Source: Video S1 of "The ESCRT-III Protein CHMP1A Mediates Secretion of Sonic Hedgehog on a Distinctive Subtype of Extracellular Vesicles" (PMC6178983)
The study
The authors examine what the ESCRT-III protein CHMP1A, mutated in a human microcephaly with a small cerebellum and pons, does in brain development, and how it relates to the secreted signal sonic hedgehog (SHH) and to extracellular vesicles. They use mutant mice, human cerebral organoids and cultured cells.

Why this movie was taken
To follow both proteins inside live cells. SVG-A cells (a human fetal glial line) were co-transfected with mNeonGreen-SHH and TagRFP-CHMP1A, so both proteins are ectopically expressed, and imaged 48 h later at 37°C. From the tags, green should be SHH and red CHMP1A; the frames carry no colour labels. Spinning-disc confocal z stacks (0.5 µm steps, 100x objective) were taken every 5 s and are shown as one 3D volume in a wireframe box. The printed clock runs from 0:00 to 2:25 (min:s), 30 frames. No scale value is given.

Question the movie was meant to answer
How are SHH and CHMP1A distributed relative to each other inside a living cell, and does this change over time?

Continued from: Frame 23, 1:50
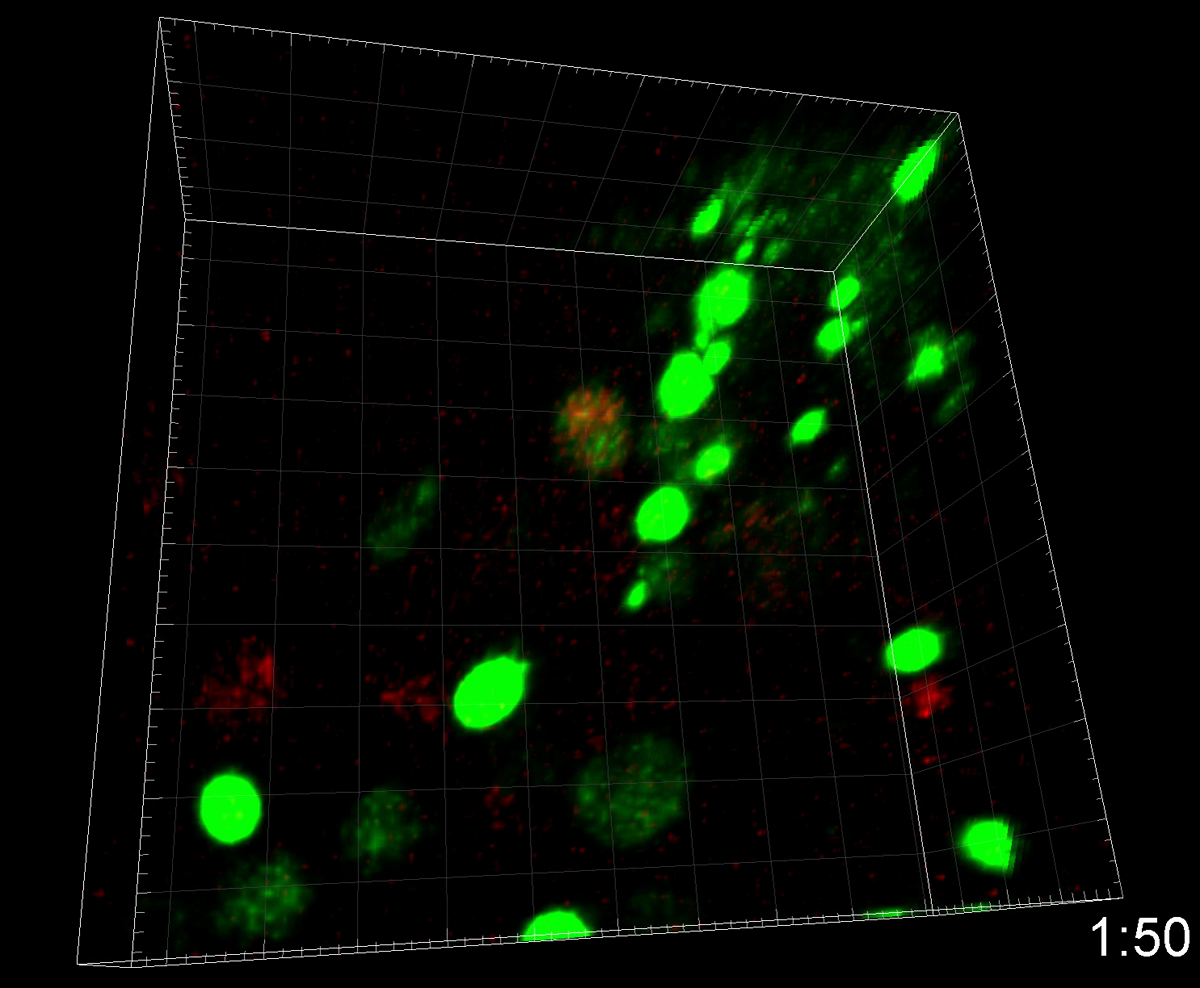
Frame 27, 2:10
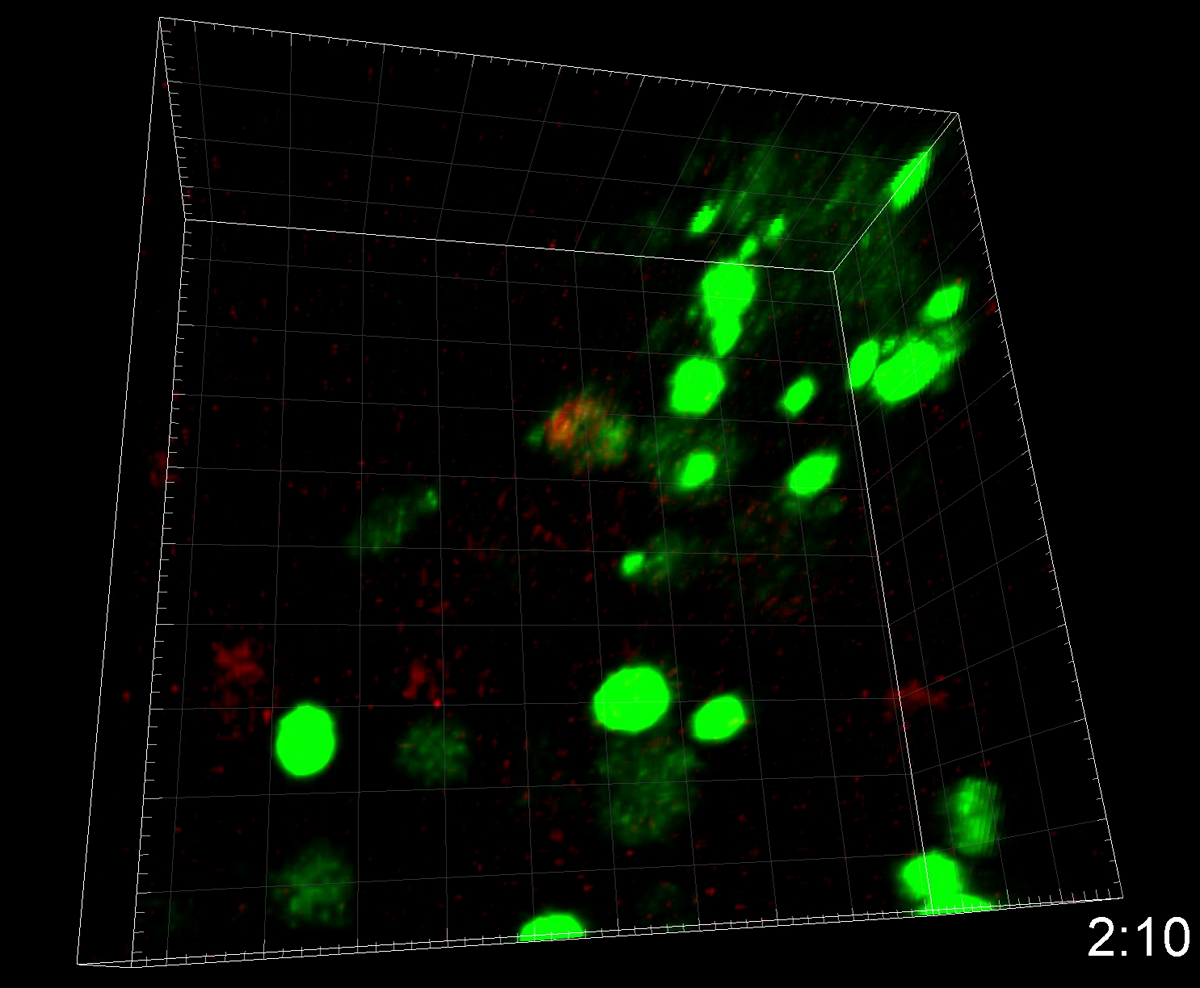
The CHMP1A at the persistent pair keeps its dim SHH cloud for another 20 s with no bright body touching it. Its grains gather on the side away from the crowded SHH column at 2:00, spread by 2:05, and lie to that side again at 2:10 as the cloud flattens. This fits CHMP1A occupying a shifting part of a shared or linked, probably endosomal, compartment, although optical sectioning cannot exclude close apposition.

Bright SHH bodies again prove temporary partners, some slower to leave than others. At the edge CHMP1A cluster, a body of constant size has stayed within about its own width since 1:25, some 35 s, and remains there at 2:00. By 2:05 it is gone, leaving CHMP1A in place, and a body of the same size appears nearer the centre, probably the same one. The central body leaves its small CHMP1A patch and looks rounder by 1:55, so its elongation was not a lasting shape.

Dim clouds are not uniformly slow or bound to CHMP1A: one jumps onto that small patch at 2:00 and separates by 2:05. A large body leaves the column while another appears beside it, too far for certain tracking.

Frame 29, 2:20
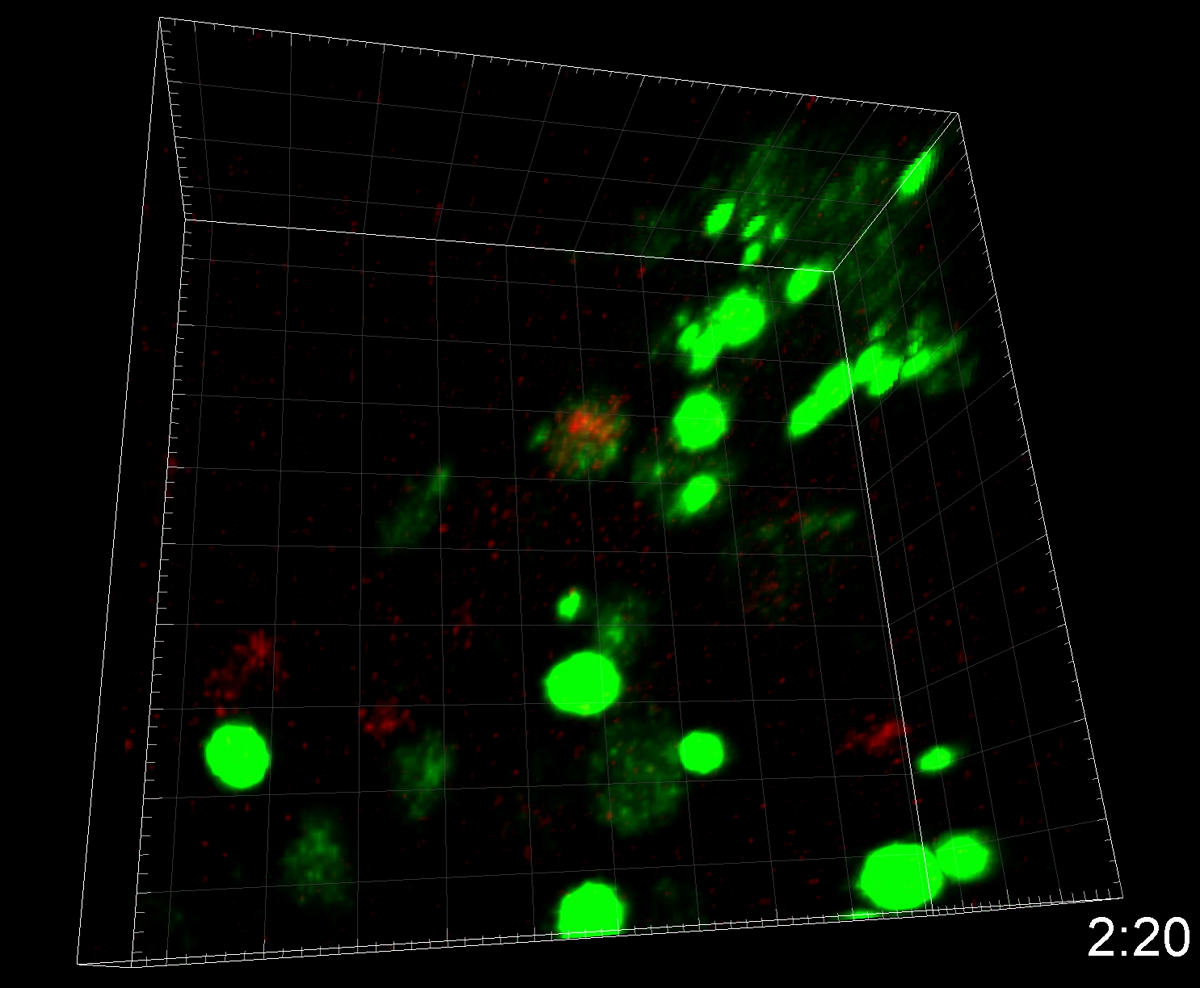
The CHMP1A at the persistent pair still shares its space with the dim SHH cloud, with no bright body touching it. Its grains shift from one side over the cloud's upper part and toward its middle by 2:20, so the association lasts while CHMP1A's distribution within it changes. At the repeatedly visited edge cluster, CHMP1A moves inward as a small SHH body appears nearby but stays separate, so closeness there still does not become association.

SHH compartments can also move together. A compact SHH body and the dim cloud beside it travel the same way through both steps, while the larger cloud below stays put. This suggests local linkage or shared transport, although the gap between them widens by 2:20.

A striped, dim SHH object at 2:10 is followed by a large bright body near its place. If they are the same, motion during the stack made it look dim, so brightness alone does not separate two SHH pools. It and a smaller neighbour stay in contact without visible fusion.

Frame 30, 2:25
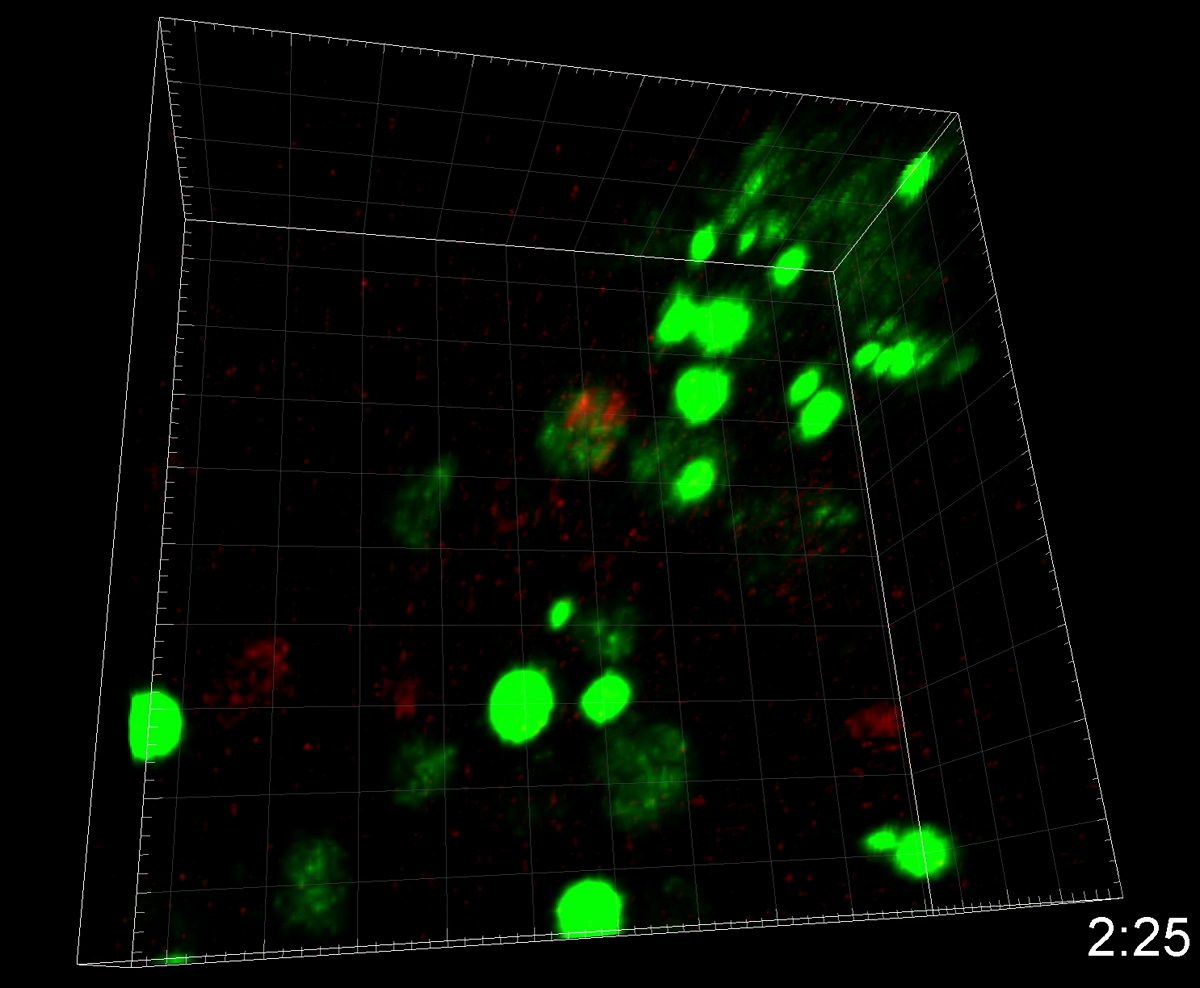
The CHMP1A at the persistent pair ends the movie still overlapping its dim SHH cloud, now gathered toward one side with more of the cloud left uncovered. Across 2 min 25 s their proximity has outlasted every bright neighbour, so a shared or closely linked compartment, probably endosomal, remains the best reading. Without an organelle marker, and with limited axial resolution, neither its identity nor ESCRT activity is shown.

Bright SHH bodies stay mobile and temporary. The one below the outer CHMP1A patch apparently jumps to the volume's boundary, leaving the patch behind. The small body near the repeatedly visited cluster is gone, while CHMP1A remains. A central body probably leaves the border of a large dim cloud, which barely moves. An elongated SHH structure resolves into two bodies, probably neighbours rather than a fused compartment.

Overall, most SHH and CHMP1A remain separate, with many brief encounters and one lasting association.

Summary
These cells handle SHH, a lipid-modified secreted signal, in at least two visible forms: bright, smooth bodies and dim, rounded, granular clouds. CHMP1A, an ESCRT-III subunit that helps bud vesicles into endosomes, forms grainy clusters that mostly lie apart from bright SHH.

From 0:00 to 2:25 the bright bodies stayed mobile, often changing neighbours within 5 s. Two central bodies that could be followed wandered back and forth in a confined area. One small body probably crossed inward from the edge between 1:05 and 1:25, about eleven of its own diameters in 20 s, as expected for directed transport. Contacts with CHMP1A varied in length: one edge cluster was overlaid at 0:20, clear by 0:25, overlaid at 0:40, abutted until 0:50, and had a body close by from 1:25 to 2:00. No contact between SHH bodies was clearly resolved as fusion, though some mergers at the boundary remain ambiguous.

One CHMP1A cluster lay within a dim SHH cloud from the first image to the last. They moved together between 1:15 and 1:40. A bright body stayed beside them until about 1:20, then left; a second, smaller one touched them at 1:40 and 1:45 and was gone by 1:50; the pair remained. The shared compartment is probably an endosome, perhaps multivesicular. No vesicle budding, cargo transfer or secretion was seen.

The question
The movie answers partly. SHH and CHMP1A are mostly separate, with many temporary contacts and one lasting, partial association. Frames 0:00 and 0:30 show the separation and changing neighbours. Frames 1:05, 1:40 and 2:25 show CHMP1A sharing a dim SHH cloud, over a varying portion of it. Where the two overlap, most of the CHMP1A cluster lies on dim SHH in nearly every image, while much of the cloud is free of CHMP1A. So the distribution changes over seconds, while one pairing lasts the whole 2 min 25 s. Faint SHH also mingles with diffuse CHMP1A speckle near the centre, but too weakly to call an association.

The movie cannot show whether CHMP1A is inside, on or merely against that compartment, because axial resolution is limited and there is no organelle marker. Saturated bright bodies could hide CHMP1A. This is one volume with both proteins overexpressed, so how common the association is remains open.

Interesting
1. CHMP1A stays with the SHH cloud for at least 145 s. In HeLa cells another ESCRT-III subunit, CHMP4B, stays on an endosome about 80 s per wave [PMC6062606], and CHMP1A has been found in small extracellular vesicles from another human cell line [PMC9986085]. So CHMP1A here could be held on internal vesicles, or replenished by repeated waves at the limiting membrane; overexpression could also prolong it. I am sure of the duration, unsure of the cause. Test with endogenous tags, CD63 or Rab7 markers, FRAP and correlative electron microscopy.

2. The clouds are lasting round compartments with a granular texture. The largest keeps its size throughout, yet its fine SHH grains, followed from 1:25 to 2:00, match no better from one image to the next than chance, and CHMP1A grains also shift within the persistent cloud (1:05, 1:40, 2:25). Small vesicles moving in a lumen would do this; rotation or noise could too. My confidence is moderate for the granularity, low for vesicle motion. Most clouds lack obvious CHMP1A, so they may be different cargo stages. Test with unsaturated exposure and faster super-resolution imaging.

3. CHMP1A signal falls to about 30% of its start in the persistent cluster, the edge cluster and the diffuse speckle alike, while SHH falls only about 20%. Disassembly of clusters should move signal into the diffuse pool, which fades as well, so photobleaching explains it best. Late CHMP1A-poor areas should therefore not be read as loss of ESCRT-III. Test with a bleaching control at lower exposure.

